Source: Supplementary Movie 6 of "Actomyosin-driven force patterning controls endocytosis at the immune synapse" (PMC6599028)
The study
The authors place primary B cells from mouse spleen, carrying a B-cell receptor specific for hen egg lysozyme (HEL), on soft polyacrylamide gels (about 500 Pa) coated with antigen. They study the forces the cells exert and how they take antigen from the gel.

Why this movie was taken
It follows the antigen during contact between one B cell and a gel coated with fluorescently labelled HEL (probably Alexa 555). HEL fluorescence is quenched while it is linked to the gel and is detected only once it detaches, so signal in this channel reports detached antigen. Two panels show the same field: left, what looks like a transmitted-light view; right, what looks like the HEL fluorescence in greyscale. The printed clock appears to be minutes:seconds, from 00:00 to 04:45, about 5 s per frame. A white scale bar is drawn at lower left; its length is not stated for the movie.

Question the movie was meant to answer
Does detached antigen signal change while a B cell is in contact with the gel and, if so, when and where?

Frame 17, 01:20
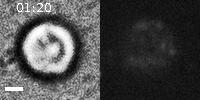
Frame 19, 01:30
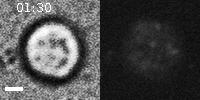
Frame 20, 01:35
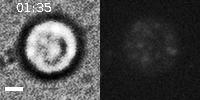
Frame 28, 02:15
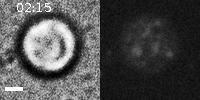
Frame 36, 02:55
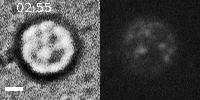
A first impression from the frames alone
The interior becomes polarised, with a lasting dark crescent facing the side that first released HEL. Seen in frames: until about 01:00 the interior shows several dark patches in a rough ring, with some bias to the contact side. From about 01:20 a dark crescent cups a bright oval on the outer-contact side, and in most later frames it returns to nearly the same orientation, even after disturbances near 02:50-03:00 and 03:35. Inference: the nucleus or an organelle-rich region may be oriented relative to the first productive contact, an early polarity axis set along the gel plane before any central synapse exists. Established: B cells polarise their centrosome and lysosomes toward antigen, usually described over longer times. The same orientation also argues against free rolling. Transmitted light cannot identify the structure, and lensing by a tilted cell could give a similar crescent.

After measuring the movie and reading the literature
B cell interior settles into a lasting one-sided pattern
In the one cell filmed, about 70 seconds after landing on an antigen gel the interior seen in ordinary light abruptly takes on a dark crescent that stays on the same side for most of the next two and a half minutes, but the match with the first antigen-release side is too loose to show that antigen sets it, and two other filmed cells also hold a steady interior pattern.

The test that matters most could not be run. Whether antigen release sets the direction of the crescent needs many cells, labelled nuclei and a no-antigen control in transmitted light; there is one cell, no label inside it and no such control.

What is seen in that cell is clear. On landing, its interior is unsettled, with dark patches changing from frame to frame. At 01:20 a dark crescent cupping a bright oval appears on the image-right side. Correlation with the later pattern jumps from 0.37 to 0.78 between frames 16 and 17. In 26 of 34 frames up to frame 50 the pattern stays within 20 degrees, against 8 of 14 before. Filtering out shading leaves 21 of 34 against 4 of 14. The pattern is disturbed at frames 35-36 and 44, returns, and fragments after about frame 51.

Its exact direction is not secure. My first value, +5 degrees with a narrow interval, did not survive: reasonable choices of centre and radius give -31 to +45. Early antigen signal is no sharper. It moves from +49 to -21 degrees, and part of it was on the gel before the cell came. A match between two such broad ranges is weak evidence. The claimed early bias to the antigen side was not found; most measures put the early dark patches elsewhere.

The crescent appears with the cell's largest one-frame displacement, 7.5 pixels, while the gel stays nearly still and its texture is unchanged. So the cell shifted or tilted; the focus did not step. The crescent does not follow the halo shadow. The likeliest structure is the border or a lobe of the large nucleus, out of focus because the microscope was focused on the bead plane. That is inference, and lensing by the tilted cell remains a real rival at about 25%.

A steady interior is not special to this cell. Movie 3 keeps its orientation in all frames (50, ten of them repeats), Movie 5 in about 41 of 46 early frames. Movie 5 then loses it, 17 of 40 in frames 131-170, so steadiness need not last.

The paper uses the movie for antigen detachment, and in the text and figures read does not discuss the interior. Labelled B-cell nuclei are known to rotate so that the groove faces antigen, over about 8 minutes or longer (PMC9592083; PMC8863768), along an axis toward the synapse. Only an axis within the gel plane would be new, and I put that at about 5%.

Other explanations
1. Polarity axis set by first HEL release (first reader). About 10%; seen in 1 of 1 cell only as a loose same-side match. Needed tests, none possible here: crescent angle against release side across many cells, a no-antigen control in transmitted light, and nuclear or centrosomal labels. FOR: crescent -31 to +45 against HEL +49 to -21. AGAINST: both ranges span about 70 deg, so a match is easy to get by chance; early dark axis mostly away from HEL; later rim HEL averages +116 deg, weakly directed (resultant 0.19).
2. Purely optical: lensing by a tilted cell or uneven illumination. About 25%. FOR: strong defocus rings; onset coincides with a cell shift; filtering out the dipole lowers the match from 0.67 to 0.41; microscope focused on the bead plane. AGAINST: crescent axis does not follow the halo shadow (about -93 to -123 deg from frame 20) or, on average, the bright rim (mostly +60 to +130); it survives the frame-19 loss of gel texture and returns after two disturbances.
3. Crescent made by detached HEL or vesicles holding it. Under 5%. AGAINST: transmitted-light and HEL patterns correlate -0.04 to 0.16 in the main windows (0.28 in the two frames 35-36) against a rotated-null SD of 0.18-0.30.

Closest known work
PMC9592083 (eLife 2022; passages opened) is nearest: with labelled nucleus and centrosome in B cells touching antigen droplets, the bean-shaped nucleus rotates until its invagination faces the synapse (about 8 min), then moves rearward from about 15 min. Same: nuclear reorientation after antigen contact. Differs: axis is cell-to-antigen (here perpendicular to the gel), slower, labelled. PMC8863768 (Front Immunol 2022; passages opened): the nuclear groove reorients toward immobilised antigen, including on antigen-coated coverslips; axis again toward the synaptic plane. PMC4802043 (abstract only): centrosome tethered to the nucleus in resting lymphocytes. Left as new: only the untested idea of an axis within the gel plane tied to the first release site; none of the passages read tests it.

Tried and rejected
First segmentation failed in several frames and was replaced by a circle fit. A narrow bootstrap interval for the crescent axis was withdrawn after the 18-choice sensitivity test. A dark-moment measure did not match the visible crescent in Movie 5, so template rotation was used. HEL avoiding the crescent: not found. 'HEL accumulates opposite the crescent' (+139 deg, frames 24-34): offset about 1 px of a 25 px radius, not claimed. Step in gel focus as trigger at frame 17: not supported. HEL rim spot as a fixed gel mark: position varies by several pixels, unresolved. Five literature searches: no in-plane axis tied to first antigen release found.

